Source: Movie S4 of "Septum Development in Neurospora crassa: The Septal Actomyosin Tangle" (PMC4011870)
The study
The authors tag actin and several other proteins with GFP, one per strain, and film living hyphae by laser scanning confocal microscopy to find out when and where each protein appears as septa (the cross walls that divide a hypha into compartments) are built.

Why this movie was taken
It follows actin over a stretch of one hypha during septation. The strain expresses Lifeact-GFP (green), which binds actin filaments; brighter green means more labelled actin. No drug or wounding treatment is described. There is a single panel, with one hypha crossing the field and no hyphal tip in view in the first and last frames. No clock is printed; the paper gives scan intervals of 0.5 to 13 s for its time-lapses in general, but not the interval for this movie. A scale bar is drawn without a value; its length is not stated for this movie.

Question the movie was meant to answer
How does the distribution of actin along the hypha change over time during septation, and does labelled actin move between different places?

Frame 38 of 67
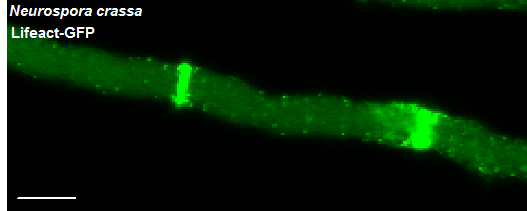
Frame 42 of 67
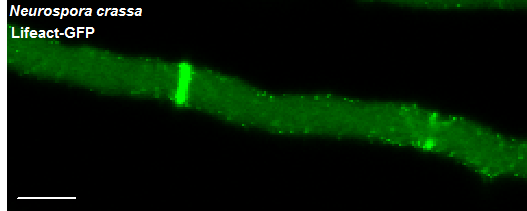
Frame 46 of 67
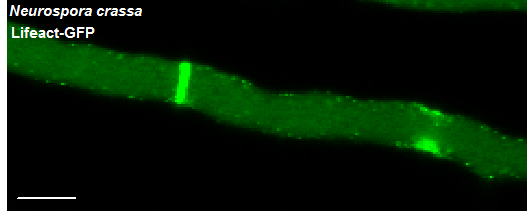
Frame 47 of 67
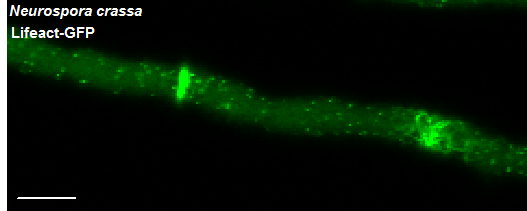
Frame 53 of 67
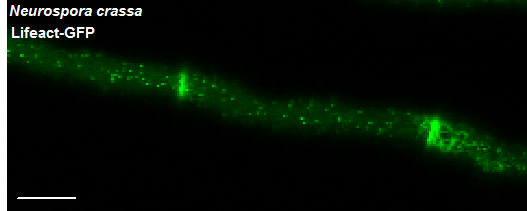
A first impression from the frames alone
A nearly finished actin band breaks up into a loose tangle and is rebuilt at almost the same position. Seen: a narrow transverse band (frames 38-40) is reduced to weak edge remnants (42-44). Irregular looping mesh then appears there (46-51), and a clean bar forms by frame 53 at about the same axial position, a small fraction of a hyphal width away. The bright first ring in the same frames argues against a simple intensity or focus drop. Established: actin rings normally progress from tangle to ring. Inference: the site has a memory that outlasts most of the filaments, such as a cortical GTPase, anillin-like scaffold or formin patch, or surviving filaments outside the section. A ring-to-tangle reversal in untreated cells would be unusual.

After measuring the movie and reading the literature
Half-made actin ring loosens, then completes in place
At one future cross-wall of one fungal hypha, the actin tangle narrowed almost to a ring, spread out again around a patch that survived on one side, and then tightened into a lasting ring at about the same spot.

Two decisive tests could not be run: no timed z-stack shows whether the whole ring was lost, and no second marker shows whether a cortical cue remained. What follows rests on one event.

Neurospora builds a cross wall by gathering a cortical tangle of actin cables (SAT) and compacting it into a ring (CAR). The first reader saw a nearly finished ring lost, replaced by a tangle, and rebuilt in place, and inferred a site memory.

The sequence is real but overstated. At site 2 the band narrows from 72 to 10 px between frames 34 and 43, widens to 22-30 px at frames 44-49, and settles at 8-11 px from frame 54. Widening begins before the focus jump at 46>47: cytoplasmic brightness is steady at frames 43-46 while the lower-edge focus grows from 10 to 29 px. The final ring lies 1-2 px from the first convergence.

Against the claim of near-total loss: frames 34-46 drift toward mid-depth, where even an intact ring is only two edge foci (Fig 6A), and frames 42-43 show two opposed foci. Only the upper one then goes missing, at 44-45; the lower stays bright throughout. The first ring is a weak focus control, because a constricted ring appears as a bar mid-plane.

A persistent remnant at 432-434 px therefore suffices to explain the position (inference); actin-independent memory is not required. Position is not always kept: at site 1 the first convergence lay at 194-199 px but the ring formed at 179. In Movie S6 a site condensed, re-expanded, recondensed about 5 px away, then vanished.

Two rounds of actin gain appear at 3 of 7 actin sites: both sites here and the aborted site in S6, with focus changes confounding the amounts. Three S1 septa and the S2 septum show one round. Two rounds are not the normal course. Same-position rescue is 1 of 7.

The nearest known result is in the source paper: occasional CAR abortion, in which a coalescing SAT disperses and cables reassemble at some distance (Fig 4B). It does not describe same-site rescue or mention this event. My searches found no other report, but an unopened MST-1 paper (PMC3998894) may be relevant.

Best reading: condensation stalls, a partial ring survives, and actin builds up around it again and completes the ring. Whether this is new assembly or unravelling, and why it stalled, is untested. It is a rescued relative of the published abortion, so modest interest.

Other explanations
1) Optical depth: the ring was never lost; medial sectioning hid its near and far arcs. FOR: planes really change, and a medial ring is two dots. AGAINST: upper focus absent at 44-45 and the lower one broadens about threefold in one plane. As the whole explanation 0.15; as a contributor to the apparent loss 0.7.
2) Actin-independent cortical memory (RHO-4, BUD-4, formin). FOR: 1-2 px match, 1 of 3 two-round sites. AGAINST: actin never fully leaves; site 1 ring 15-20 px from first convergence; S6 band moves 286-287 > 291 px, then disappears; the paper finds BUD-4 and BNI-1 arrive late and argues BUD-4 is not a landmark. 0.12 as the required cause. Untested.
3) Ordinary proto-CAR migration and asymmetric compaction (Fig 3B). FOR: the band moves 416 > 432 px while narrowing. AGAINST: does not predict re-broadening. 0.1.
4) Imaging stress stalling septation. FOR: three S1 septa each show one rise and fall. AGAINST: S2, also filmed at close range, shows one round; dose was not tested. 0.2, compatible with the main explanation.
5) Spliced or reordered frames. FOR: jumps at 33>34 and 46>47 (diff 15.7, 8.5). AGAINST: shapes progress continuously on each side of 46>47; an untimed gap is possible. 0.05.

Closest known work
Nearest: PMC4011870 (opened), the source paper: same strain and process; a coalescing SAT disperses in untreated cells. Differs: no septum at that site, cables reassemble elsewhere. Left as new: one instance in which re-expansion ends in a ring at the same position.
PMC2654139 (opened, passages): grasshopper spermatocyte contractile ring disintegrates and its actin is reused; differs, forced by micromanipulation and ring ectopic.
PMC5133687 (opened, passages): review, mentions SAT/CAR only.
PMC3804505 (opened, word search only): septation-network paper; the words searched found nothing relevant.
PMC3998894 (not opened, abstract opening only): MST-1 and proper actin ring formation in Neurospora; unchecked lead that could reduce the novelty.
PMC5863765 and PMC5077295 (not opened): fission yeast ring without spatial cues; actin bundles expelled during contraction.

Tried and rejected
Ring 1 as focus control: rejected, a constricted ring is a bar in a medial section. Two rounds as a general rule: rejected; S1 septa show single maxima (2617 at frame 34, 1971 at 57, 1733 at 84), S2 one maximum. General positional memory: came out against at site 1 (15-20 px) and S6 (about 5 px, then lost). Second site in S6 (12081 > 6401 > 16742): not counted, recovery coincides with a baseline step at 35>36. S5 judged by eye on a noisy kymograph. Matching Fig 4A panels to Movie S4 by eye: no convincing match. Absolute timing: S4 frame interval not given, none claimed. First kymograph had a centreline detour between the sites; site 2 was re-measured in a check.

